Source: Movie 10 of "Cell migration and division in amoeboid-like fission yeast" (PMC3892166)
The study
The authors use fission yeast (Schizosaccharomyces pombe) lacking pck2, a protein kinase C homologue needed for cell wall synthesis. The wall is digested with enzymes and the cells are left to recover in sorbitol medium, an osmotic stabiliser; they rebuild only a weak or partial wall ("RP-pck2Δ" cells). The authors film how such cells behave over hours.

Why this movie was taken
It is a drug test. Cells were treated with 10 µM Latrunculin B, which disrupts F-actin and is used to prevent assembly of the actomyosin ring. Red: myosin light chain Rlc1-tdTomato, the ring marker. Green: GFP-Atb2 (tubulin, mitotic spindle) and, according to the matching figure, Cut11-GFP (nuclear envelope); the movie caption lists only tubulin in green. Single panel, maximum projections of several focal planes, one frame every 7.5 min, about 360 min in total, drug at time 0. No readable clock or scale bar; the small red marks at the top right are unexplained.

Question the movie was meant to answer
What happens to cell shape, nuclei, myosin signal and cell number over several hours in Latrunculin B?

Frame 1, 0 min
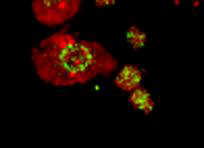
Fission yeast normally keeps its rod shape because a stiff wall resists turgor. It divides by closed mitosis inside an intact nuclear envelope, then an actomyosin ring constricts at mid-cell while new wall is laid down behind it as a septum. These pck2Δ cells have only a weak, partly rebuilt wall, and sorbitol keeps them from bursting. Latrunculin B sequesters actin monomers, so filaments are lost as they turn over and no ring should assemble. The test is whether such cells can still change shape, cycle their nuclei and multiply without one.

At the start, the central cell has lost the rod form: it is broad and irregular, tapering to a blunt protrusion, as expected where the wall no longer imposes a shape. It holds one large nucleus, its envelope outlined by a dotted rim that fits Cut11 at nuclear pores. With no spindle bar visible, it is probably in interphase. Rlc1 is mostly diffuse in the cytoplasm, with brighter patches beside the nucleus but no ring or band; at time 0 this cannot yet be credited to the drug. A second large cell lies partly out of view. The small bodies nearby, with mixed speckled signal and no clear nuclear rim, may be small cells, fragments or dying cells.

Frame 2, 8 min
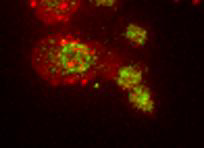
The central cell stays a single-nucleus cell with no contractile ring, and its Rlc1 now stands out as discrete clumps. The even cytoplasmic Rlc1 signal has dimmed, leaving spots around the nucleus and a few near the cell margin; the neighbouring cell shows similar spots. Two processes could do this. Latrunculin may already be removing filaments, leaving myosin unable to organise. Or the cell may be starting mitosis, when myosin normally leaves the cytoplasm and collects in nodes at the cortex around the nucleus. The background also rose across the whole field as the cells dimmed, so altered contrast or bleaching could explain part of the change.

The nuclear envelope remains closed and roughly the same size. Faint streaks inside its outline could be microtubules lying over the nucleus or envelope seen in projection. None is a convincing spindle, so interphase and early mitosis cannot yet be told apart. The broad body and blunt protrusion persist, though the protrusion is now faint, giving no sign of division.

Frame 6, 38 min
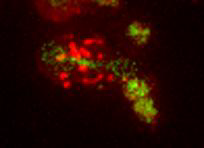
The central cell has gone through anaphase without a contractile ring, so losing the ring has not stopped nuclear division. Its single nucleus stayed round until about 23 min, was stretched by 31 min, and by 38 min has become two faint, dotted envelopes joined by a tubulin bar. This fits closed mitosis, with the spindle elongating inside the envelope and pushing its two halves apart. One half lies at the broad end. The other now lies close to where the protrusion's tip was at the start, so the protrusion has grown wide enough to receive a nucleus. The neighbouring pair of small bodies has shifted away from it, as if pushed.

Rlc1 meanwhile gathered into brighter clumps and short bars, spread over a wide central zone around the spindle; clump signal nearly doubled from 23 to 38 min, which bleaching cannot explain. An untreated RP-pck2Δ cell from the same study joins its Rlc1 into one ring while the spindle elongates. In other wall-stripped fission yeast, rings also form at the equator unless actin filaments are severed (PMC5863765). Here recruitment probably continues while compaction fails, as expected with Latrunculin. No furrow is visible yet.

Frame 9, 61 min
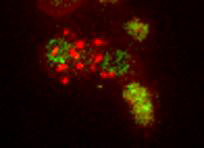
The central cell has left mitosis with two separate nuclei in one still-undivided body. The tubulin bar was gone by 46 min, so the spindle disassembled within one frame interval. Each daughter nucleus then showed a clearer, rounder rim, consistent with a resealed envelope. The nuclei moved slightly closer together by 54 min, probably because no spindle now holds them apart; cell shape change or tilt in projection could contribute.

Rlc1 stays concentrated mostly between and around the nuclei, but its longer bars give way to compact, separate clumps by 61 min. They rearrange without lining up into a band or drawing together. This supports failed compaction: myosin clusters probably merge or contract locally, without a continuous actin network to link them. Normally the ring would constrict around spindle breakdown and then lose its myosin. Here I see no furrow, though the cell edge is faint, so division by another route remains open.

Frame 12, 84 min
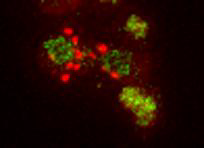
The central cell remains binucleate and undivided, but its cytoplasm is moving into the protrusion end while its myosin stays in separate clumps. The nuclei remain about as far apart as before, each with a closed, dotted rim and no spindle, so both are probably in interphase. The broad end has become smaller since the start, and faint cytoplasmic Rlc1 now surrounds the protrusion-side nucleus. That end is therefore a lobe rather than a narrow protrusion, still broadly joined to the rest.

Rlc1 bars have rounded up a little further, and since 69 min several clumps have formed a loose arc along the inner side of the broad-end nucleus, while others sit near the protrusion-side nucleus. The arc never becomes continuous or tightens, so it is not a working ring, and its alignment may partly reflect projection.

Rlc1 has now stayed clustered for nearly 40 min after spindle loss. Fission yeast given far lower Latrunculin doses keep repairing their rings and delay the next mitosis (PMC3275627). A similar response may act here, or the clumps may be aggregates that need actin turnover to disassemble. Lingering alone is not specific to the drug: an untreated RP-pck2Δ cell from the same study also keeps Rlc1 after its spindle breaks down, but in a ring that slides. The two small touching bodies near the protrusion overlap as one lobed mass, with no nuclear rim or ring.

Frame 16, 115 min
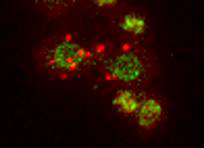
The central cell stays binucleate, and its myosin clumps now part company with the nuclei. Both nuclei shift the same way, toward the protrusion end, keeping roughly their spacing, while the clump between them hardly moves. Several clumps that formed the loose arc now overlie the broad-end nucleus, so the arc was not a structure fixed to its inner face. Some clumps may sit at the cortex, but projection hides their depth.

Rlc1 is also redistributing: clumps around the broad-end nucleus become fewer or weaker, while one appears beside the protrusion-side nucleus by 100 min and persists, through local clustering or drift. No band or spindle forms. Faint cytoplasmic Rlc1 surrounds each nucleus with a dimmer zone between, and it reaches a little farther beyond the protrusion-side nucleus than at 84 min. The nuclei are therefore probably being carried by cytoplasm flowing into that lobe. The zone between is a broad waist, still filled, rather than a furrow.

The two small bodies near the protrusion, which had overlapped, slide apart until both outlines are clear again at 115 min. They were already separate outlines at the start, so this is not a new division.

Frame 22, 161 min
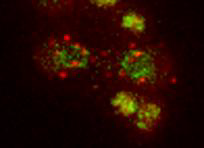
The binucleate cell is spreading lengthwise without a ring, as cytoplasm moves into the protrusion end. Its two nuclei move slightly farther apart with no spindle to push them, and most of that shift is by the protrusion-side nucleus. Cytoplasmic Rlc1 beyond that nucleus advances by nearly a fifth of the cell's starting length in 45 min, while the broad end shrinks a little. Flow into the growing lobe is therefore the likely carrier of the nucleus. A weak wall that yields at one end, under pressure from the rest of the cell, would produce such a flow; neither pressure nor wall is reported here. Two lobes are now clear. Cytoplasmic signal between them is weaker than in either lobe but still above the surroundings, so they are probably still joined.

Myosin is leaving the middle. The prominent clump between the nuclei holds until 146 min, then fades by 161 min, while more clumps gather around or over the protrusion-side nucleus and one appears near that end's outer margin at 161 min. The middle is therefore not being cut by accumulating myosin. Clump turnover, drift through the focal planes and bleaching could all contribute to the fading.

The paired smaller bodies stay in contact.

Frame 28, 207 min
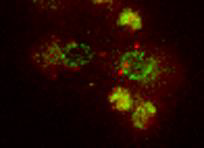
The waist of the binucleate cell is thinning without a ring, while the cell loses its leftover myosin clumps. Cytoplasmic signal between the lobes falls toward the level of the surroundings, apart from a faint clump that lingers there. The broad end keeps shrinking and the outer edge of the protrusion end advances further. Cytoplasm is therefore probably draining from one lobe to the other, leaving little in the neck.

Rlc1 disappears first from the protrusion end's outer margin, where the clump at 161 min is gone by 169 min and so was not a lasting accumulation. The clumps flanking the broad-end nucleus persist longer, with the last bright one gone by 207 min, while a few remain bright beside the protrusion-side nucleus. This uneven loss argues against bleaching alone and weakens the idea that the clumps cannot disassemble without actin turnover. Slow release into the cytoplasm is likely, though focal drift may hide some.

Both nuclei keep closed rims and no spindle is visible, so interphase still fits. They are no longer separating: the broad-end nucleus comes to lie at the inner edge of its lobe, with speckled cytoplasm on its outer side, and similar material lies beyond its sister. The paired smaller bodies stay in contact.

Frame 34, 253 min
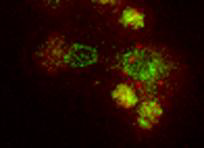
The two lobes are now joined by a faint strand of cytoplasm at most, still without a ring or spindle. Between the nuclei the Rlc1 signal is only slightly above the haze around the cell. The broad end has shrunk to about a third of the area its half of the cell filled at 8 min and hardly shrinks further, so bulk flow between the lobes has probably nearly stopped.

Rlc1 clumps disappear from the broad end and from between the nuclei after 222 min. At the protrusion end one clump persists, moving across or around the nucleus. Another persists on the side facing the paired smaller bodies from 230 min, and a further one shows nearby by 245 min. Speckled cytoplasm also extends from this lobe toward the paired bodies, so it is probably spreading that way.

The nuclei keep their spacing; their small common shift is shared by neighbouring bodies, so it is drift rather than cell movement. The protrusion-side nucleus looks larger, but signal across its rim, possibly microtubules or envelope seen face-on, blurs its outline. In other work, fission yeast nuclear volume follows the volume of cell around it (PMC6899009), so the larger lobe may explain this. The broad-end nucleus keeps a closed rim. The paired bodies stay close together.

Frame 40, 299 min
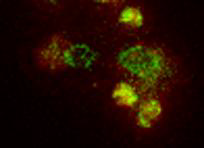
The protrusion-side nucleus is being reshaped inside its lobe, without entering a visible mitosis. Its envelope is fairly round until 268 min, narrows toward the paired smaller bodies by 283 min, and by 299 min is a broad oval reaching farther toward its sister. No spindle bar or second envelope appears. At 291 min a thin curved streak runs from the nuclear margin toward the paired bodies; it could be a microtubule bundle or drawn-out envelope. Microtubule forces or cytoplasmic flow could deform a nucleus this way, and tilt in projection may add to it. Its clearer outline supports the earlier impression that it is larger than its sister, which stays in place with little lasting change.

This lobe is also losing its last prominent Rlc1 clumps. The one below the nucleus is still bright at 276 min but gone by 291 min, while the one at the nuclear margin fades by 299 min. Dispersal is likely, with some bleaching or focal loss possible. No ring or visible cut forms between the nuclei, so separation remains unresolved.

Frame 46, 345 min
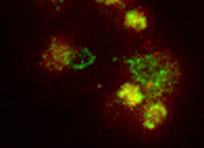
The last trace of signal joining the two lobes is lost at the end of this interval, while both nuclei depart from round. The protrusion-side envelope becomes angular by 306 min, with a corner toward its sister that sharpens and blunts repeatedly; at 337 and 345 min a small separate fleck lies just beyond the corner. A taut strand between the lobes, or microtubules, could draw the envelope out like this, though squeezing by cytoplasm, tilt or focus could contribute. A faint streak of cytoplasmic Rlc1 remains between the nuclei until 337 min. At 345 min it cannot be told from the surroundings, and the gap between the nuclei is wider. This fits a thin neck finally parting or becoming too thin to see.

The broad-end envelope is an oval tapering toward its sister at 322 min, and shows only a crescent-shaped inner rim at 314 and again at 345 min, its outer side overlain by speckled cytoplasm. No spindle forms, so interphase still fits.

Cytoplasmic Rlc1 also brightens beyond the paired bodies from about 322 min, so the protrusion-end lobe is probably sending a new bulge past them. Single Rlc1 spots recur in this lobe: facing the paired bodies at 306 and 329 min, on the opposite margin at 314 min, and more weakly toward the paired bodies at 345 min. They probably re-form locally or pass through focus, and none builds a ring.

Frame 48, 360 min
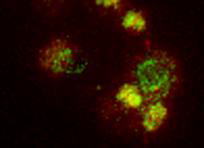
The two lobes of the binucleate cell are drawing apart, still without a myosin ring. The protrusion-side nucleus loses the corner that pointed toward its sister, rounding up and moving back by 352 min, while the broad-end nucleus shifts outward. By 360 min the nuclei lie about as far apart as the whole cell was long at the start. The opposite movements rule out simple field drift, and no spindle is visible to push the nuclei. With no cytoplasmic signal left between the lobes above the surroundings, recoil after a thin neck parted is a good explanation. Relaxing microtubules could also round the nucleus.

The protrusion-end lobe is moving as well. Its cytoplasm keeps brightening beyond the paired bodies while its nucleus moves toward them, so a new bulge there is probably pulling the lobe away from its sister.

The broad-end envelope fades to a weak partial arc amid speckled cytoplasm, through focus, bleaching or possibly declining integrity. Rlc1 persists only as a small spot beside the protrusion-side nucleus, facing the paired bodies, and another at the margin this lobe is leaving. The film thus shows one ring-free mitosis followed by probable ring-free separation into two unequal parts. Final sealing of the membrane is not reported by either marker.

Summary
Fission yeast normally divides by closed mitosis, then an actomyosin ring and septum cut the cell at its middle. This weak-walled pck2Δ cell began Latrunculin treatment as one broad, irregular body with a single nucleus and mostly diffuse Rlc1. Its nucleus was stretched at 31 min and had become two envelopes joined by a spindle at 38 min; the spindle was gone by 46 min. One daughter nucleus came to lie near the old tip of the protrusion, which had widened to receive it. Rlc1 gathered into bars and clumps around the dividing nucleus but never compacted into a ring, as expected if myosin clusters lack an actin network to link them. An untreated RP-pck2Δ cell in the same study does form a ring at this stage.

Over the next hours cytoplasm moved into the protrusion end: its outer edge advanced by about a third of the starting cell length between 84 and 222 min, while the broad end shrank. A waist formed between the nuclei, thinned from about 161 min to a faint strand by 222–253 min, and could not be detected from 345 min. Myosin did not gather there: clumps left the middle and broad end between about 146 and 222 min. At 345–360 min the nuclei moved apart with no spindle visible, probably by recoil of a broken neck and movement of the protrusion-end lobe.

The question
The movie answers this largely. Nuclei are clearest: one at 0 min, two from 38 min, with no second mitosis seen. Myosin is also clear: scattered clumps but no ring at 38–61 min, declining by 161–253 min. Shape is readable from faint cytoplasmic Rlc1: one body became two unequal lobes. Cell number probably rose from one to two without a ring. A thread too fine to see could remain, because neither marker shows the plasma membrane and this is a single cell. The paired small bodies do not help, since they are already two touching bodies at 0 min.

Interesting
1. Division may be driven by flow rather than by a ring. One end grows, the other shrinks, and the neck between them thins over hours. In the same study, drug-free pck2Δ cells retract at the rear as a protrusion expands, which could provide this flow. Confidence is high for the reshaping, moderate for separation, low for the driving force. A membrane marker with photobleaching of one lobe's cytoplasm would time the loss of connection, and changing sorbitol concentration would test pressure.

2. Rlc1 clumps persist for at least 100 min after spindle loss, then disappear unevenly. The untreated cell's ring also outlasts its spindle, so persistence alone is not a drug effect; failure to form a ring is the clearer difference. Confidence is high for persistence, low for cause. Photobleaching recovery of single clumps and Latrunculin washout would test this.

3. No further mitosis follows for over five hours. At far lower Latrunculin doses, a Clp1-dependent response delays mitosis while rings are repaired (PMC3275627). It may act here, but drug toxicity, light damage or poor growth could too. Confidence is moderate for the delay, low for the mechanism. Test untreated RP-pck2Δ cells under identical imaging, and cells lacking Clp1. The sisters also diverge: the protrusion-side nucleus looks larger by 253 min, while the broad-end envelope is only a partial arc at 360 min. Unequal cytoplasm may explain the first and decline of the shrunken lobe the second. Volume imaging with a viability dye would test this.

